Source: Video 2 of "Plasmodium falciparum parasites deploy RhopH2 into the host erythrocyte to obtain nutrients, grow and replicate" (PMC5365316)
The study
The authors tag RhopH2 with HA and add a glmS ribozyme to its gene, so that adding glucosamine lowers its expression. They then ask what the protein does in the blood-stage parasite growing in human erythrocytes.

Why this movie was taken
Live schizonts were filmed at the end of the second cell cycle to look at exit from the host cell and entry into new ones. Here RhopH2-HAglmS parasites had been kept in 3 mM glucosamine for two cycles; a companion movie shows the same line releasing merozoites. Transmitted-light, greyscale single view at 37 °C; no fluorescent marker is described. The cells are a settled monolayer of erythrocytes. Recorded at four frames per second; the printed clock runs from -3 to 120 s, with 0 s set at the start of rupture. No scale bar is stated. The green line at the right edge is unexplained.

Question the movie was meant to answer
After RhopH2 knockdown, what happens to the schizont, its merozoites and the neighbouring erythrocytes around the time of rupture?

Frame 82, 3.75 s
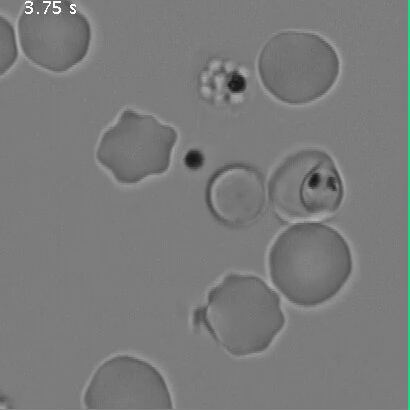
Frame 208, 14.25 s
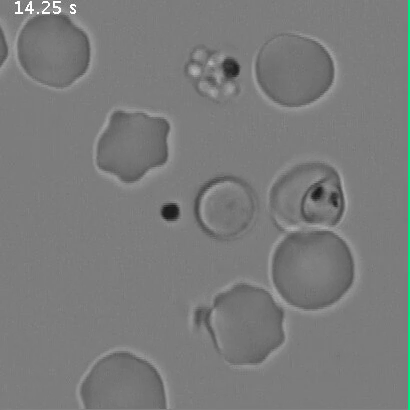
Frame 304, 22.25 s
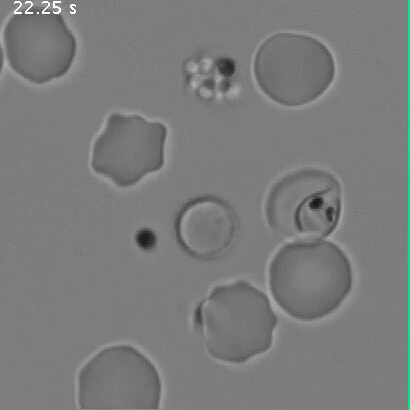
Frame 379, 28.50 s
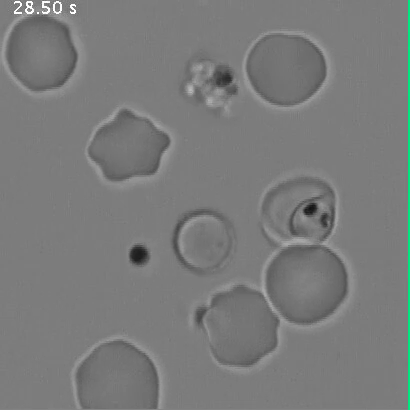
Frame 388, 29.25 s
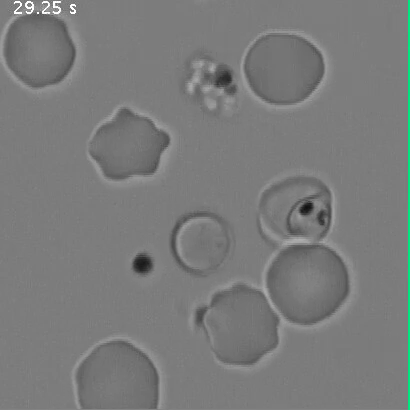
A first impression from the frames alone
Host leakage and merozoite dispersal are uncoupled by more than a minute. Frames show the host losing its contrast at about 0 s and a faint rim shrinking onto the parasite. About ten merozoite-like units then stay in one rolling, flexing cluster with the haemozoin until about 67.75 s. Normal egress scatters merozoites within seconds (established). Inference: membrane permeabilisation and mechanical opening are separate steps, and this parasite stalls between them. The membrane would have become leaky and lost tension without tearing, so the recoil that normally helps scatter merozoites never acts. Incomplete maturation after two cycles of poor nutrient supply is a likelier cause than a direct RhopH2 role, but one cell cannot decide.

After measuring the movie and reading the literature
Malaria parasites stay clumped after host rupture
In the one knockdown parasite filmed, the host cell outline fades at time zero but the daughter parasites stay in one clump for about 68 seconds, as the authors themselves report; a thin membrane-like arc is still visible beside the remaining clump near the end.

The missing tests come first: there is no host-cytosol dye, no membrane label, and only one knockdown cell on film, so leakage and cause cannot be tested.

The observation is right for that one cell. Around 0 s the schizont loses its bright interior and dark outline, individual merozoites appear, and a faint rim draws in over three to four seconds. The merozoites then remain one cluster with the haemozoin. Its hull area stays near 3000 square pixels until 68 s and reaches about 4460 by 69-70 s; by eye it opens between 68 and 69 s. A second measure agrees after 30 s but is spoiled by neighbours before that, and it gives no clear step in the control. In the untreated companion movie the images show merozoites bursting out within half a second. The lighting step at 30 s touches neither event.

The interpretation is partly supported. Outline loss and dispersal are separate in time, but whether an untorn membrane held the cluster is not shown. Two readings remain close. In the authors' reading, starved parasites have not finished dividing when egress begins, so merozoites stay tethered. It fits their statement that clumps outlast membrane remnants, the group still near the haemozoin after opening, and the similar picture after PfMOP loss. In the other, residual membrane retains them, as in SERA5 mutants. The abrupt opening fits this, and so does a thin arc beside the leftover cluster from about 101 to 120 s, which went against my first view that the membrane was gone early. No rim is resolved between about 5 and 68 s, but a tight one would be hidden. I put tethering at 0.5 and retention at 0.4. An indirect nutritional cause, favoured by the first reader, is also the authors' view; RhopH3 truncation left egress normal after one cycle.

The finding is not new. The video legend says that the membrane begins to break down at 0 s but the merozoites do not disperse until about 68 s later, and the text describes clumping in treated ruptures (eleven treated, nine untreated) and none in treated 3D7. Figure 5a shows this very cell. Figure 6 holds no egress filming. Rupture or poration without dispersal is also known in SERA5 and LCAT mutants. What remains is the unplotted delay per cell, which one cell cannot supply, and a late membrane-like remnant, a minor detail. I score it low.

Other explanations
(1) Merozoites retained by a residual, collapsed membrane, about 0.4. For: early rim shrinking onto the cluster, abrupt opening, late thin arc, and SERA5-null merozoites transiently trapped in residual membranes. Against: no rim resolved around the cluster between about 5 and 68 s, though a tight one would be hidden by the merozoites' halos; no sign whether the membrane was torn. The stricter form (leaky but untorn until 68 s) is about 0.15 within this. (2) Glucosamine side effect, about 0.04: treated 3D7 did not clump (authors, data not shown). (3) Focus or segmentation artefact, below 0.03. (4) Direct rhoptry role of RhopH2, about 0.03: egress was normal after RhopH3 truncation at the end of cycle 1. Both (1) and the best explanation may act together.

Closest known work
Nearest: PMC5365316 (source, opened), the same cell with the same 68 s delay and a proposed cause; nothing of the main finding is left as new. PMC5500368 (SERA5, opened): merozoites transiently trapped in residual membrane, dispersing over minutes, poration normal; different gene, labelled membranes. PMC10325081 (LCAT, opened): host membrane rupture without efficient dispersal, clumps freed by shear; different gene. PMC4853479 (PfMOP, opened): rupture on time, merozoites attached to residual body through faulty segmentation. PMC5365315 (RhopH3, opened): egress normal at end of cycle 1. PMC4608996 (MSP1, opened in part): vacuole then host membrane rupture within seconds in normal egress.

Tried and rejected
A first spread measure was dominated by neighbouring cells and discarded. A radial rim profile and automatic circle fit could not follow the faint rim, so rim shrinkage rests on images and hull area. The spot-separation measure works only after about 30 s in the main movie and not in the control. My first reading, that membrane remnants were gone after the first seconds, was weakened by the high-contrast late frames, and I lowered the tethering explanation from 0.6 to 0.5. Needed but not possible here: soluble host dye, membrane labels, more knockdown cells, treated parental cells on film.

